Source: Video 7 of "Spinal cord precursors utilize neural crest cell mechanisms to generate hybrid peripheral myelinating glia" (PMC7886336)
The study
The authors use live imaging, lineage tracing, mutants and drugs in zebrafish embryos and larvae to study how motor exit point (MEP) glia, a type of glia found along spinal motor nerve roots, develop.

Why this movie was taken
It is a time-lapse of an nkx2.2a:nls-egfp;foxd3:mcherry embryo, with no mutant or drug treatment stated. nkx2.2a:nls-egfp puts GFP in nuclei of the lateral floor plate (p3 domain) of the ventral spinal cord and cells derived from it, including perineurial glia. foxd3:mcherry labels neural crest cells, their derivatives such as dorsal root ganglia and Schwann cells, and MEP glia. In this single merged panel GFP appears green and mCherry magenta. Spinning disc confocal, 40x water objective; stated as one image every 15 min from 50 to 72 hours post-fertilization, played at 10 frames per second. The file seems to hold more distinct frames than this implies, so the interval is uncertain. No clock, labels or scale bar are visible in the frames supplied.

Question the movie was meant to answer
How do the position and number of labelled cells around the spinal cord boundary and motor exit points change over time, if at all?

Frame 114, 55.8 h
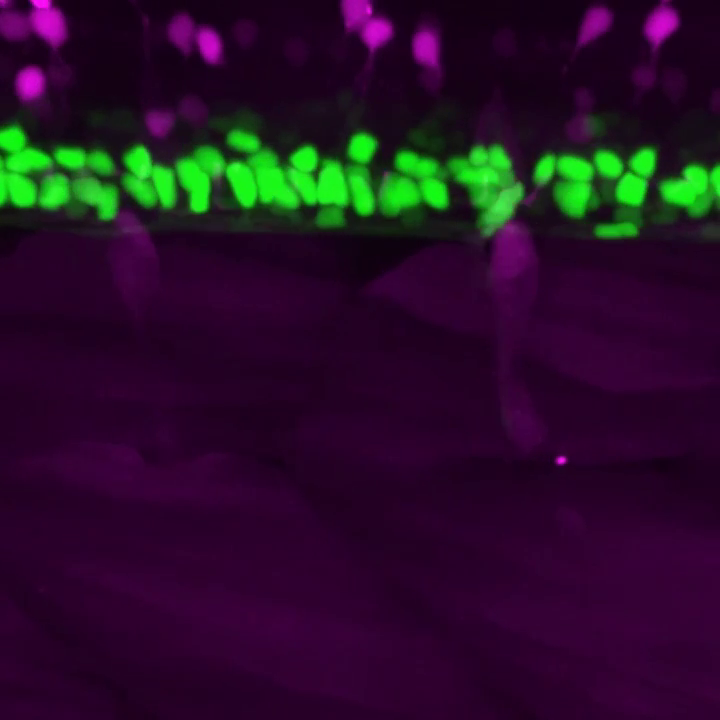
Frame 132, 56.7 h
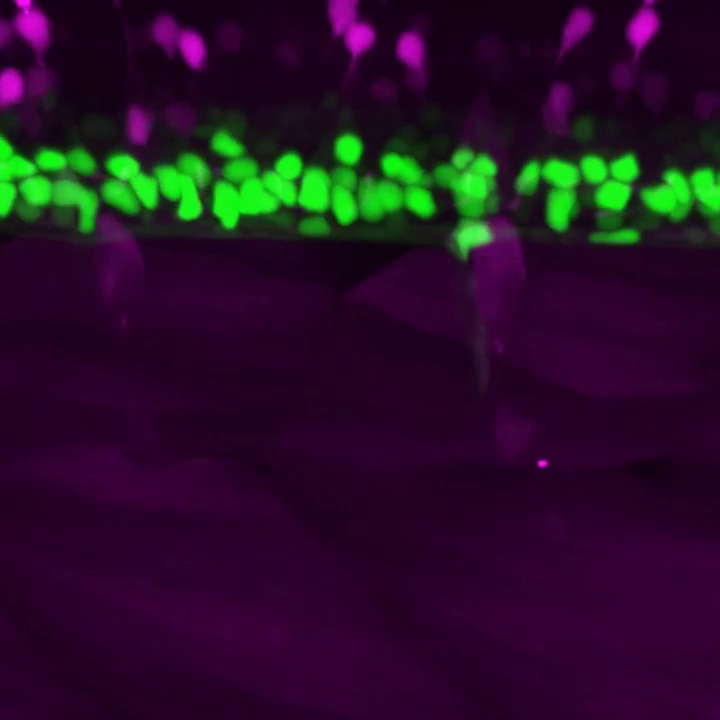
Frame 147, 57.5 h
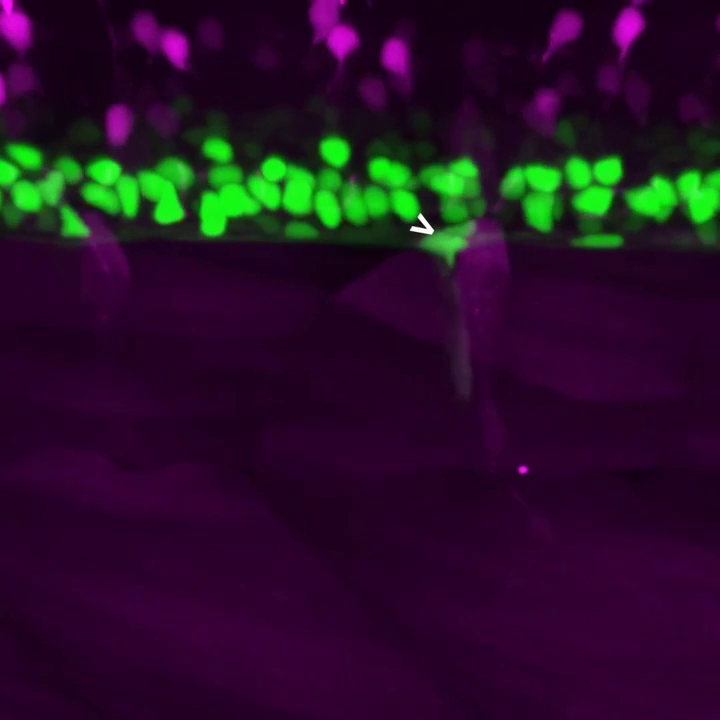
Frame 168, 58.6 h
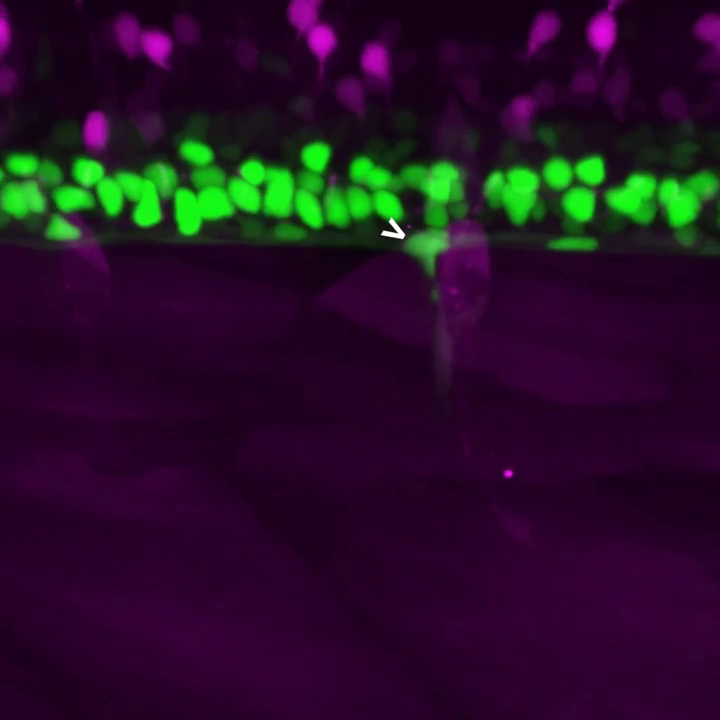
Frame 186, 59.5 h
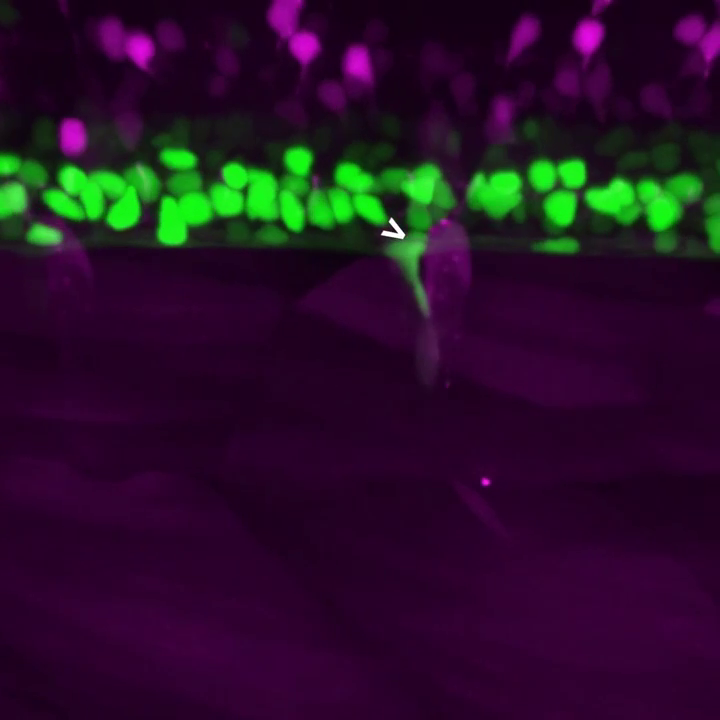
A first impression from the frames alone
The exiting nucleus stalls at the CNS boundary for hours, then drains through quickly. Seen: the nkx2.2a-positive nucleus leaves its place in the floor plate in one short step (frames 112-118) and lies flat at the cord's edge. It passes through T, funnel and stalk shapes until about frame 190, and is a compact body outside by frame 207. The GFP process is already outside during the wait, so reaching out is not the slow step. Inference: passage of the nucleus sets the pace of exit. A small basement-membrane opening, crowding by the resident cell, or nuclear stiffness could each cause this. Absolute durations depend on the uncertain frame interval.

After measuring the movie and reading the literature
Glial nucleus pauses at spinal cord edge
In one normal zebrafish embryo, the nucleus of a glial cell leaving the spinal cord stayed mostly at the cord's edge for about 2.6 to 4.3 hours and then slid out over about 1.5 to 2.5 hours; why it paused was not tested.

The cause of the pause was not tested: no reporter here shows the basement membrane, the opening, or the nuclear envelope. What can be tested is the sequence, and it is there in one untreated root.

The file repeats each image three times, giving 144 images, so durations depend on an interval of about 9 or 15 min. The glial nucleus leaves the floor plate at frames 111-117 and flattens at the cord edge. For 17 images (2.6 or 4.3 h) only 8-24% of its later outside signal lies beyond the edge, creeping up and then flat. Over the next ten images (1.5 or 2.5 h) it moves out completely, fastest in the last five. The exit is thus shorter than the hold, but not abrupt. The nucleus is drawn into a stalk narrower than its later shape. A dim second nucleus shares the site but is too weak to be the held signal. GFP in the root process appears with arrival and peaks during the hold.

Repeats are few. In video 4, a supernumerary foxd3-mRNA cell holds for about six images and leaves in two or three. In control video 5 a cell body waits about 31 images and then steps out, with no nuclear marker; its early process shrinks during the wait, so an extended process is not a constant feature. The left root of the main movie, which I first counted, does not qualify: its nucleus stays inside the edge and is never seen leaving. Complete nuclear exits are therefore two, only one untreated.

The idea that nuclear squeezing sets the pace remains possible. Deformation is plain. But width at the edge narrows continuously, and in video 4 the nucleus appears to return to the edge within one or two images, although its second exit is slower. The paper's MMP inhibitor stalls cells at this position; that fits uncleared matrix, but a small hole as well. The supposed resident MEP cell is probably the dorsal root ganglion, by the authors' asterisks.

Fig. 1B already shows the flat nucleus at the edge with these same reporters, Fig. 4A and Fig. 1 supplement 2 show related stages, and Smith 2014 describes squeezing through. What remains is a timing for one normal cell. Many roots with a boundary marker would be needed to make it a rule.

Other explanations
1. Nuclear squeezing through a small opening sets the pace (first reader). For: flat, T, funnel, stalk, compact sequence; stalk narrower than the later nucleus; process outside first. Against: width at the edge narrows continuously and shows no constant aperture; fast return in video 4. Untested; 0.35.
2. Crowding by the resident foxd3+ cell. It lies where the authors put the DRG asterisk, so it is probably DRG. The nucleus leaves beside it without visible displacement of it. 0.08.
3. Held signal is a second nucleus. One is present, but edge signal falls three- to four-fold as the body appears outside, and funnel and stalk are continuous. No z-stack to settle it. 0.06.
4. Drift, repeated frames or projection. Drift removed, repeats counted once, and the same measure detects the exit; depth cannot be checked. 0.06.
The probabilities for 3 and 4 concern the observation; those for 1 and 2 concern its cause.

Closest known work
Nearest: PMC4181976 (Smith 2014; passages opened): cells in the cord move to the exit point at about 56 hpf, change morphology to squeeze or pinch through, and perineurial glia do the same. Same: deformation at the same boundary. Left as new: timing of the nuclear hold and exit, in one untreated root. PMC7886336 (source; opened): the boundary posture in stills and the MMP-inhibitor stall. PMC11894099 (passages opened): fly immune-cell nuclei deform in confined tissue, and the nucleus is rate-limiting in vitro. PMC10562931 (keyword passages opened): nothing on nuclear hold found. PMC6190867, PMC6250837, PMC12867410: search results only.

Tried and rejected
Not the cause: repeated frames, drift, second nucleus as whole signal. Withdrawn: the left root as a second hold, after measuring it inside the edge; fast two-way passage in video 4, since only the return is fast. Nuclear-envelope leakage from GFP in the process is not claimed: process mCherry rises too (ridge about 45 to 70), so growth or filling explains it. Video 4 edge estimates after f90 are sometimes wrong and were not used. In video 5 the early process shrinks during the hold (far signal 17k to 1k, f3-15), which goes against a steadily extended process as a general feature.

